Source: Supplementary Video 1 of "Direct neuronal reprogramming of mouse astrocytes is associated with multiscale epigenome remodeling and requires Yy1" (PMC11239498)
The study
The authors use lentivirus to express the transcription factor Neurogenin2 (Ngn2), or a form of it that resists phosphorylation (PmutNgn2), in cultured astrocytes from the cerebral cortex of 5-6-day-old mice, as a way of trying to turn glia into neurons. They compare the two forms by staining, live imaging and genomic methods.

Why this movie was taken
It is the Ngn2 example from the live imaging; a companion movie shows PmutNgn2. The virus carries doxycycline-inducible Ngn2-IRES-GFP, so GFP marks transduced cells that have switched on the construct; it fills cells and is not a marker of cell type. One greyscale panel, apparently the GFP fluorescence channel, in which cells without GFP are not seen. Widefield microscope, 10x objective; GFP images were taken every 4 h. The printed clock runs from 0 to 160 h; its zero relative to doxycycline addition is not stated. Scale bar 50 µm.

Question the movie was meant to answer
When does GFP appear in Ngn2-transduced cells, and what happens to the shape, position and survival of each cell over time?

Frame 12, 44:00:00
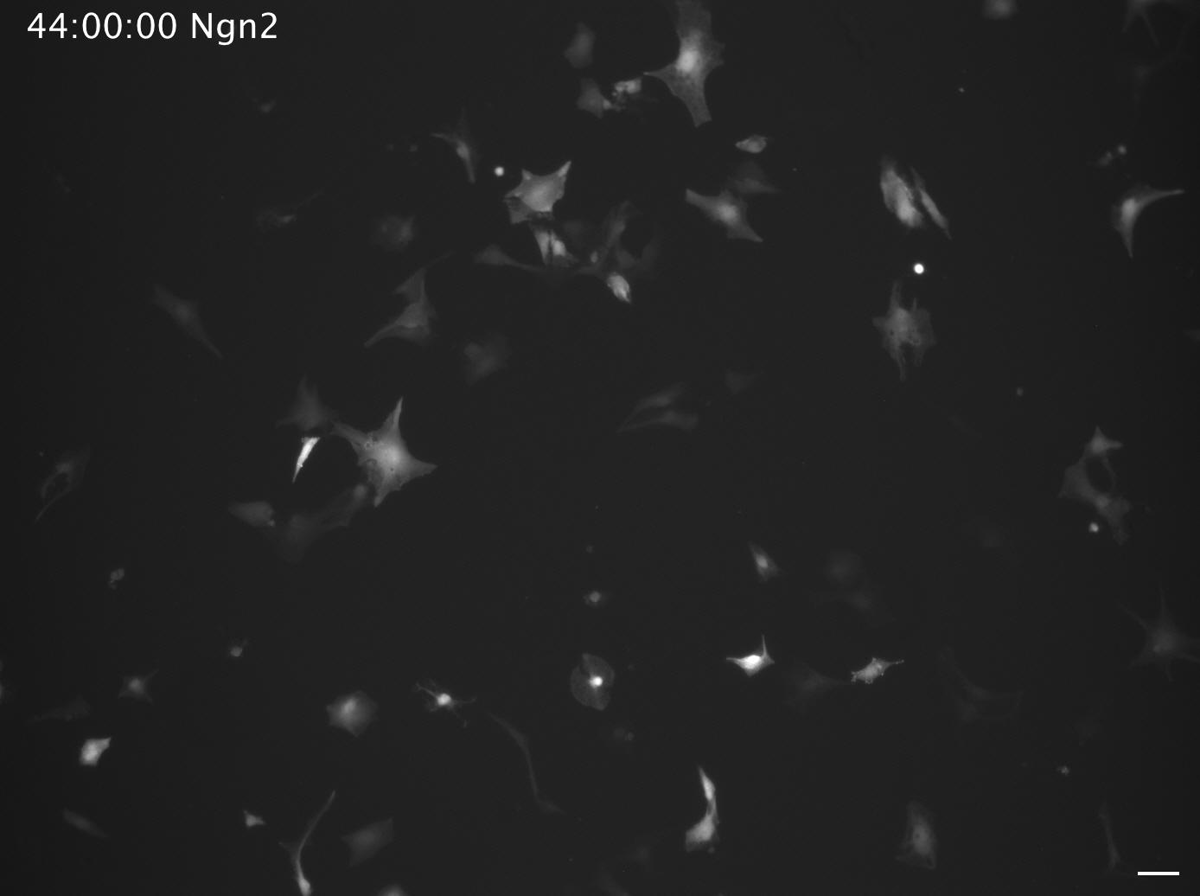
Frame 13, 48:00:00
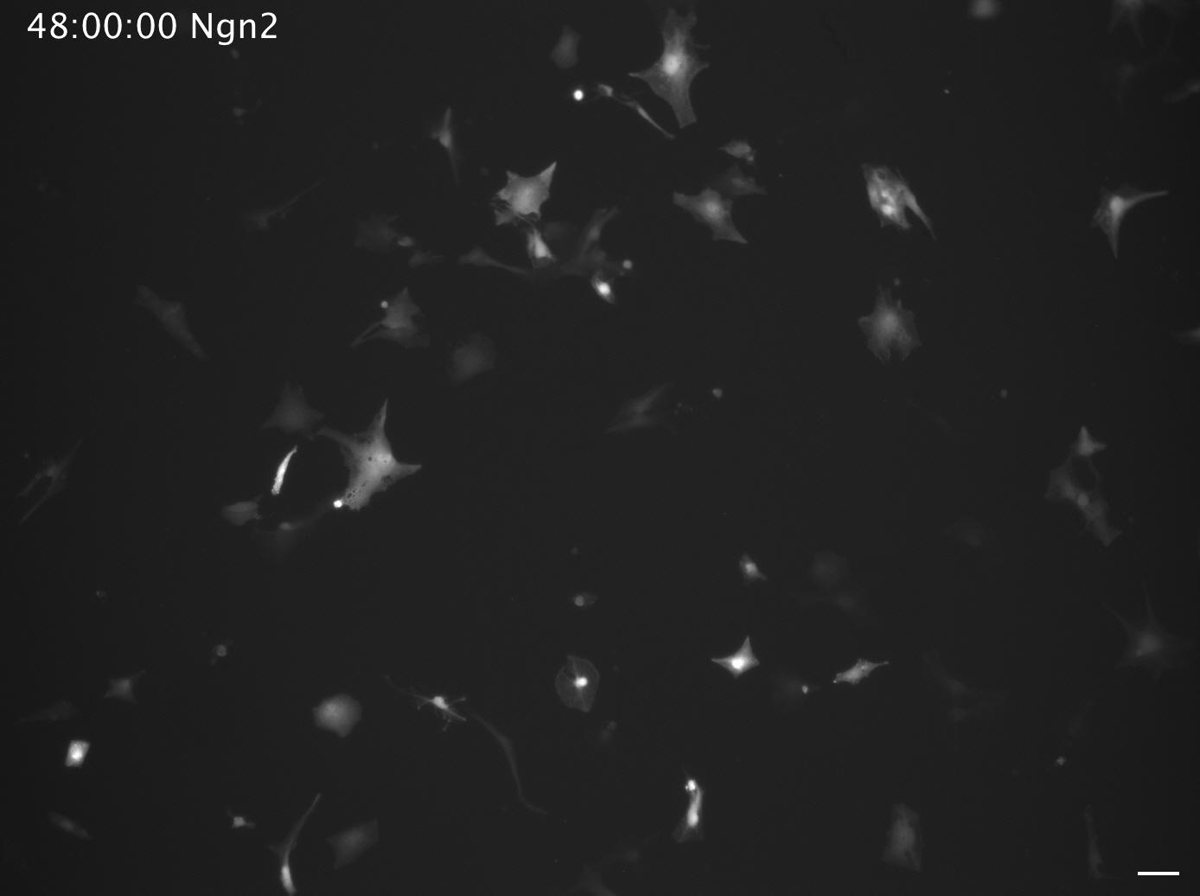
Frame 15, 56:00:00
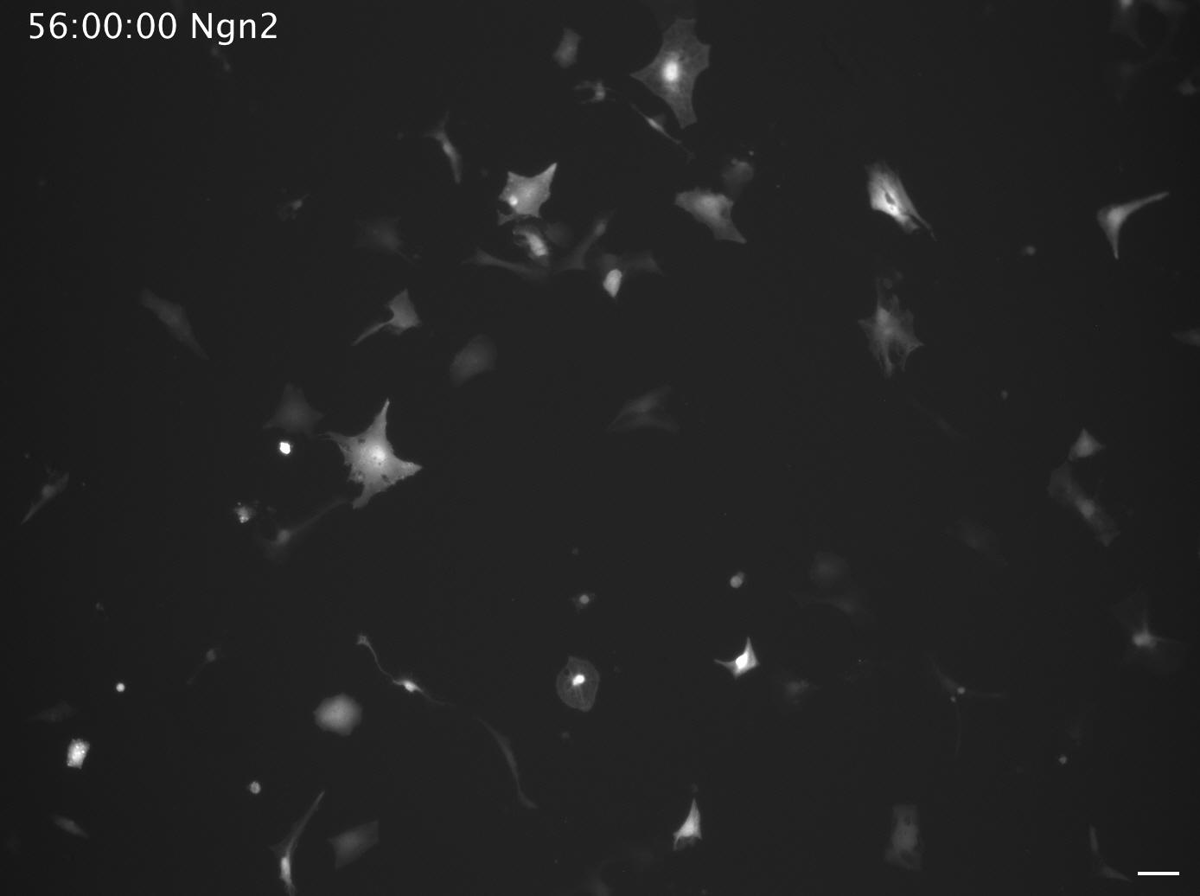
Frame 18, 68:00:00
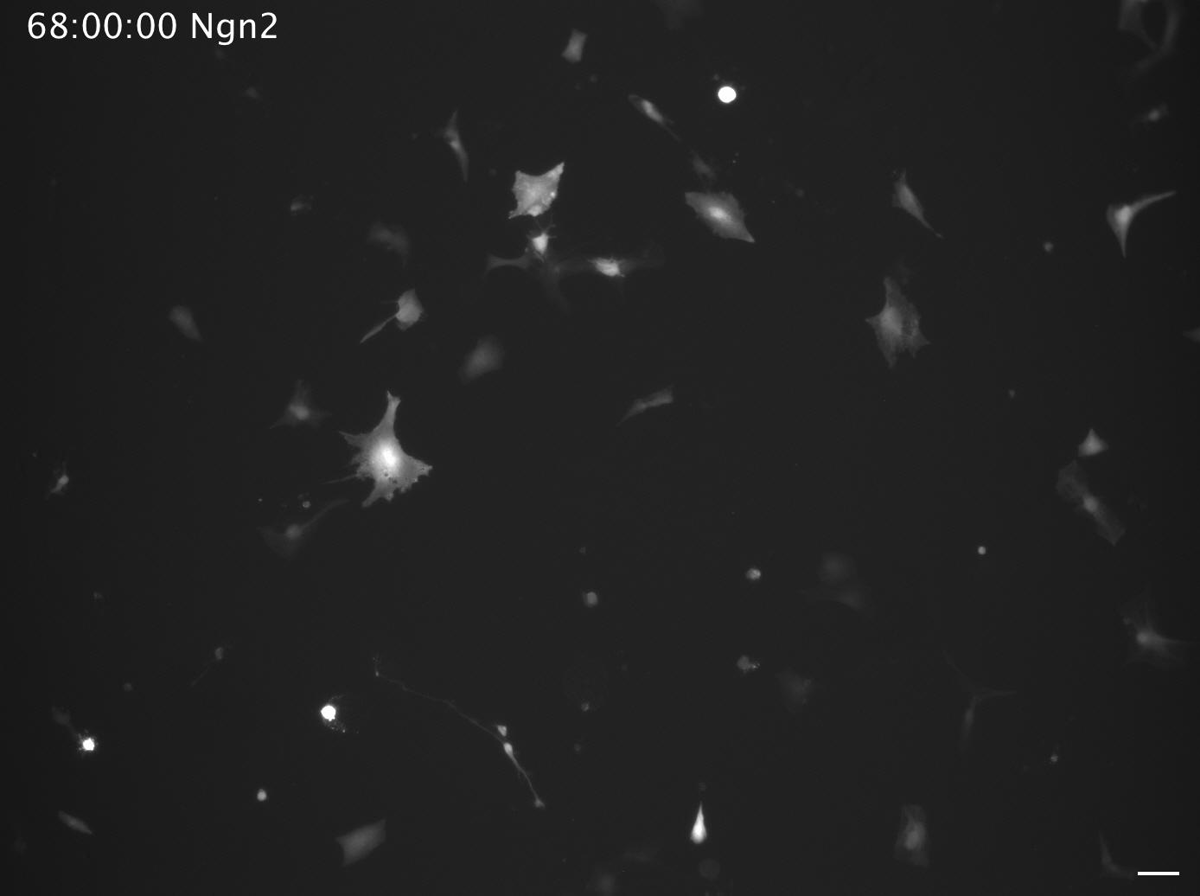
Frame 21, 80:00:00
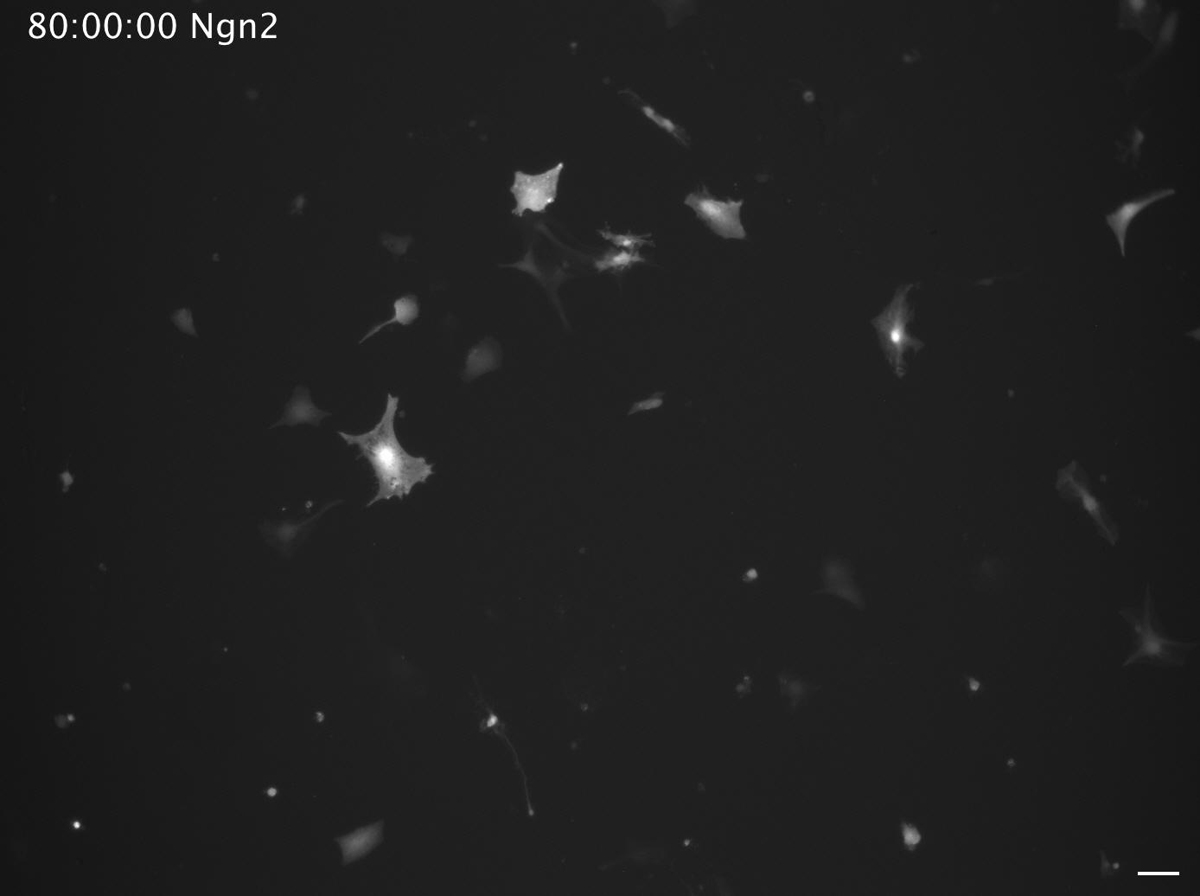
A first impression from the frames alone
The neuron-like cell takes over the track, and nearly the far anchor point, of its vanished neighbour. Seen: at 40-56 h a faint curved strand, treated in the notes as a neighbouring spindle, lies beside the small-soma cell. By 64 h the soma lies along that strand, and by 68 h the strand is no longer separable. From 80 to at least 120 h the cell's long anchored process has a similar curve and ends within a few tens of micrometres of the old strand's end. Inference: the cell may have used the neighbour, or adhesive material it left, as a rail. The strand may instead always have been its own dim process, or the two cells may have fused. Each reading changes how its 'neurite' arose, because a long process laid down by soma travel on a track is not the same as outgrowth.

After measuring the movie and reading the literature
New neuron grows along a dying neighbour's path
In one case, a cell turning neuron-like reached out beside a thin living neighbour to the place where that neighbour had been anchored, and its process lay near the neighbour's old curved line for days after the neighbour disappeared; what guided it is unknown.

In the lower centre of the Ngn2 movie, a small bright cell that becomes neuron-like lies next to a dim, curved spindle. The first reader suspected that the neuron took over the spindle's path. In this one case (1 cell, 1 neighbour) the pixels support that, with corrections. What guided the cell is untested, and no clear second case was found.

The spindle is a separate cell. It carries faint GFP from 20-28 h, is separated from the bright cell by a gap at 52-56 h, and lies beside it as a second body at 60-64 h. At 68 h a compact bright body sits in its place; at 72 h that is gone. It probably died. Fusion is unlikely: GFP in a fixed region around both falls from 37.0k to 23.6k counts between 64 and 72 h and stays near there.

The neuron did not wait for the neighbour to vanish. Between 60 and 64 h its tip went from 54 µm short of the spindle's former end to 3.6 µm from it. The curve match came later. At 64-68 h the process fits a straight line equally well, and at 72 h it is 6.7 µm from the old line. From 76 h it bows onto that line, 1.5-1.9 µm away at 80-84 h versus about 8 µm for a straight chord and 14 µm for the mirrored arc. It loosens to 6.6 µm by 132 h. Of its distal pixels at 76-140 h, 73% lie where GFP had been, versus 15% by rotation and shift. Frames of one cell are not independent.

Was the process laid by a travelling soma? At most in part. The soma moved down about 71 µm and back again, but the foot was about 54 µm ahead of it at 64 h, and the tip extended again at 100-104 h. Tip advance followed by soma retreat fits best at 4 h sampling.

An earlier, third cell had its foot at the same place until it died at 40 h. A pre-existing adhesive site or an unlabelled astrocyte therefore explains the case at least as well as material left by the spindle. GFP-negative Gfap+ cells are plentiful in Fig. 1c. Three other clusters, two of them in the PmutNgn2 movie, show no clear path reuse, though crowding weakens that test.

The source paper scores conversion time by shape and shows a different group of cells in Fig. 1i. Cells following tracks or footprints left by others is established outside neurons. The authors' 20-min phase-contrast frames could show whether an unlabelled cell lies under the path.

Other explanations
1. Strand was always the neuron's own process: against, a gap at 52-56 h and two bodies at 60-64 h. <0.03.
2. Fusion: for, the second body vanishes within 4 h. Against, pair GFP in one fixed region falls, 37.0k at 64 h, 32.1k at 68 h, 23.6k at 72 h, then flat at 21-25k; fusion should conserve it (255 ceiling never reached). Widefield 8-bit, so not decisive. 0.04.
3. Process laid only by the soma moving on a track: against, foot about 54 µm ahead of the soma at 64 h and new extension at 100-104 h. Excursions between frames are not resolved. 0.1.
4. Residue left by the neighbour: for, 1.5-1.9 µm match at 80-84 h after it had gone. Against, the process and foot were in place while it was alive, the curve did not match better than a straight line at 64-68 h, a third cell used the foot earlier, no clear repeat. 0.15.
5. Unlabelled astrocytes or surface features: for, GFP-negative Gfap+ cells abound at day 7 in Fig. 1c. Against, nothing visible here. Untested; favoured with living contact.
6. Chance meeting, with tension setting the curve: for, one case, and the process drifts to 6.6 µm by 132 h. Against, only 0.6-1.7% of directions match as well, and the mirrored arc is far worse from 72 h. 0.2.
7. Registration error: residual about 2 px, below the differences at 72-84 h. Excluded there.

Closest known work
Nearest: PMC10431708 (opened): fibroblasts leave substrate-anchored membranous tracks, stable for days, that cancer cells adhere to and follow. Same: one cell follows another's path. Differs: tracks were seen and manipulated there; no neurons and no failing neighbour. What is left as new: one example in an astrocyte-to-neuron culture, without a shown mechanism.
PMC8257581 (opened): MDCK cells leave fibronectin/laminin footprints that bias later paths, including a second batch of cells. Differs: epithelial cells on patterns.
PMC5561127 (abstract only): zebrafish axons lengthen as somas move away from anchored tips. Differs: in vivo; here the tip advanced first.
PMC7838331 (abstract only): neuroblasts migrate in chains ensheathed by astrocytes. Differs: in vivo streams.
My 10 searches found no paper on induced neurons reusing a dying neighbour's path.

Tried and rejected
Against my reading: (a) at 64-68 h the process fits a straight line to the same ends as well as the spindle's curve (3.8 vs 3.6 and 3.7 vs 3.2 µm), and at 72 h it is 6.7 µm off, so the curve match develops only after the spindle has gone; (b) at 96 h the gain over a straight line is small, 2.8 vs 3.6 µm; (c) the match loosens to 6.6 µm by 132 h; (d) no clear repeat in 3 other clusters; (e) visual search of two PmutNgn2 clusters gave no isolated case.
Rejected methods: rolling 24 h occupancy (93% vs 25% here, 62% vs 47%, 74% vs 55% and 85% vs 63% elsewhere) is confounded by cells overlapping their own past; maximum bow had unstable sign because of the hooked foot; path maxima have end artefacts (21 µm at 120 h). A box sum for the spindle at 64 h (12.9k) includes part of the neuron, so the fixed-region pair total is used instead.

